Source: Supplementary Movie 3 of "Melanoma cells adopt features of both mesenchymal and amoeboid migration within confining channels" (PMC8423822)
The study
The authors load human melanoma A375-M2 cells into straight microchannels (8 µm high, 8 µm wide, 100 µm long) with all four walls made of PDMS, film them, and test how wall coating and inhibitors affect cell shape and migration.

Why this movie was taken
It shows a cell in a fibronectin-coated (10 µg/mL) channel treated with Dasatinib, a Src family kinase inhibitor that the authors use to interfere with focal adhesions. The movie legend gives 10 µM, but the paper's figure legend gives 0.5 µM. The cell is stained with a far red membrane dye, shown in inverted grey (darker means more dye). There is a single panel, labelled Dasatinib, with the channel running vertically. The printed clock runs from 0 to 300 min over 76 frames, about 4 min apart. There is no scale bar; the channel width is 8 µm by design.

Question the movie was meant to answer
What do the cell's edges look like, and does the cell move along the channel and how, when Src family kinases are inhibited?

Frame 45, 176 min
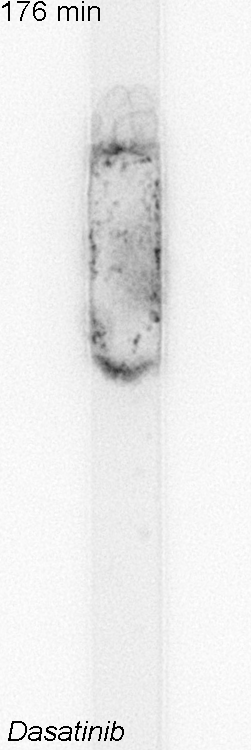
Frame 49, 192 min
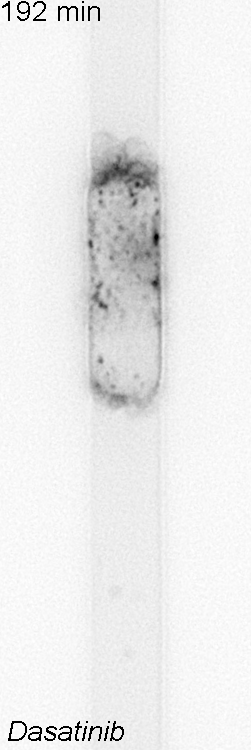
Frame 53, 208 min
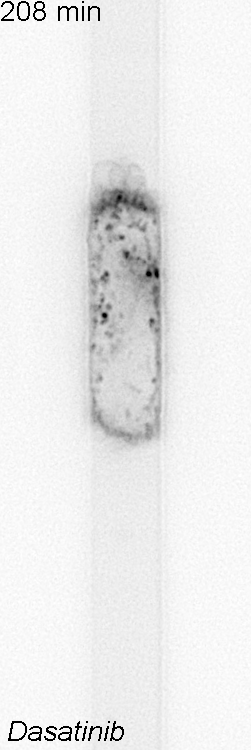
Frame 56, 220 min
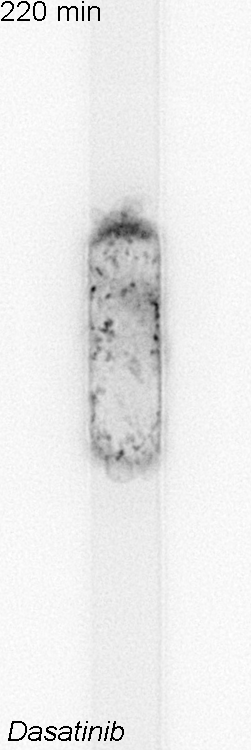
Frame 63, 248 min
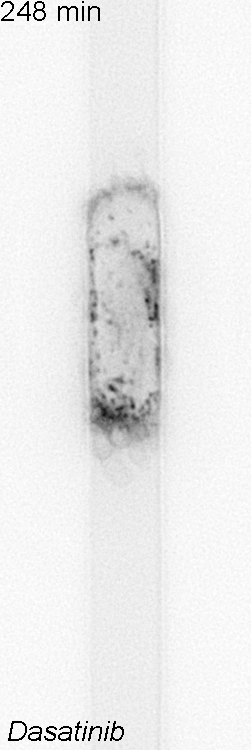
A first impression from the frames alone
Dense membrane swaps ends at each reversal and may begin shifting before the first one. Frames: the upper cap is pale around 136–152 min, darkens by 168–176 min while the cell is still barely advancing, and the lower cap thins between 176 and 188 min as the cell reverses. At the second reversal the swap runs the opposite way between 228 and 240 min. Inference: folded membrane may report cortical flow or contraction changing sign, possibly several minutes before the body turns. The swap could be true transport along the cell or local unfolding at the expanding end with folding at the retracting end. The fastest phase, 0–40 min, is an exception, because the dense band then leads.

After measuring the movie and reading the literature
Crumpled membrane swaps ends when one cell reverses
In one drug-treated melanoma cell in a narrow channel, dense membrane moved to the new trailing end at both of its two reversals, about when it turned and not reliably before, although for the first hour the dense, blebbing end was at the front.

What cannot be settled comes first: this is one cell with two reversals, there is no actin or myosin reporter, axial stage drift could not be measured, and no other movie contains a reversal.

A melanoma cell in an 8 µm channel sits like a plug, with spare membrane gathered as dark bands at its ends. The first reader noticed that the denser band changes ends when this Dasatinib-treated cell turns. That holds in 2 of 2 reversals. The end asymmetry runs from -0.51 at 120 min to +0.42 at 204 min and -0.57 at 260 min. One cap gains as the other loses (r = -0.79), while total dye varies by 3%. Bleaching or focus would not do this, and side-line sharpness does not follow it.

The idea that the swap gives early warning does not hold. By zero crossing the caps were 1-4 min early at the first reversal and 1-12 min late at the second; by half-change, 5-7 min early and then 4 min late. With 4-min frames, that is no consistent lead.

Nor is a dense rear a general rule. After 100 min asymmetry mirrors velocity (r = 0.95), but over the whole movie r is 0.48. For about an hour the cell advanced some 17 µm with the denser cap and most blebs in front, and the caps then exchanged at 65-70 min without a reversal. Of 69 moving frames, the trailing cap is denser in 51 and the trailing end blebs more in 42. The BSA cell, with the same dye, kept its blebs in front and made no clear rear cap in 84 min.

Trailing blebs dominate in the three steady windows after 108 min: 800 vs 226, 725 vs 250 and 847 vs 217. Before the first turn the leading end blebbed more, 762 vs 383.

A polarity exchange, with the contractile pole becoming the rear, is my favoured but untested cause. Passive folding and unfolding remains a serious rival for the later cycles; it explains the first hour poorly and one simple version fits badly. Transport is open because interior motion could not be resolved.

The paper shows this cell only to 36 min and describes leading-edge blebs; it does not report the swap. Myosin relocating on reversal, contractile rears in channels and posterior membrane wrinkling are known. What remains is a new case of a known kind, plus one cell's shift from front to rear blebbing, which needs counting in other Dasatinib cells.

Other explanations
(1) Passive local fold/unfold: the advancing end spreads folds, the retreating end gathers them. About 25% as sole cause. For: near-zero or slightly trailing caps, dye conservation. Against: 17 µm of advance did not exhaust the dense leading cap; the 65-70 min exchange had no reversal; a leaky-integrator version fits poorly (R2 0.015-0.18). That is one simple model, so passive folding is not excluded.
(2) Bulk transport of membrane or vesicles. Open. Interior dye asymmetry follows caps (r = 0.69 from 100 min), but displacement matching is too weak (r about 0.15 around the first turn).
(3) Focus, tilt, bleaching or scaling: under 5%. Total dye CV 3%, repeated opposite swaps, sharpness does not fit.
(4) External fluid flow moving the cell: 5-10%. Drifting debris was seen, not measured.
(5) Stage drift: cannot be excluded as part of the displacement, including the fast first hour; it would not exchange caps.
(6) For the 65-70 min exchange: an aborted reversal, since the cell nearly stalled at about 88 min. Not excluded.

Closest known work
Nearest opened: PMC8595366, HL60 neutrophils in straight channels; myosin relocalizes on induced reversal and lags Cdc42. Same: a polarity marker exchanges ends at reversal. Differs: optogenetic, myosin, not membrane dye.
PMC10635396 (opened): THP-1 monocytes in channels, overlapping methods; movement correlates with a contractile rear inferred from curvature. Differs: blebs mainly at the leading edge; no cap exchange in the passages read.
PMC9986612 (opened): Amoeba proteus; wrinkles made in the posterior, unfolded further forward. Differs: organism, no reversal in the passages read.
PMC4328143 (opened): zebrafish stable-bleb cells; actomyosin density gradient to the rear, reversible polarization. Differs: no dye caps.
PMC4807848 and PMC8253594: abstracts only.
Left as new: the membrane-dye cap and bleb exchange in one Dasatinib-treated melanoma cell, and its front-blebbing first hour.

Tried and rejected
All 40 calls are used, so no missing test can be run now. Tests needed but unavailable: more reversing Dasatinib cells, a myosin or actin reporter, a fiducial for axial drift, faster frames.
Outer-threshold end tracking was contaminated by blebs and a bad early background. A peak tracker lost the upper cap. Edge tracking missed the recessed early cap; it gave a different early asymmetry and was replaced by band tracking. Wall-texture registration was uninformative. Leaky-integrator model fitted poorly. Interior displacement matching too noisy. Searches on membrane-cortex folding, uropod folds, channel reversals and rear blebbing gave no paper reporting dye-cap exchange; paywalled work not covered.

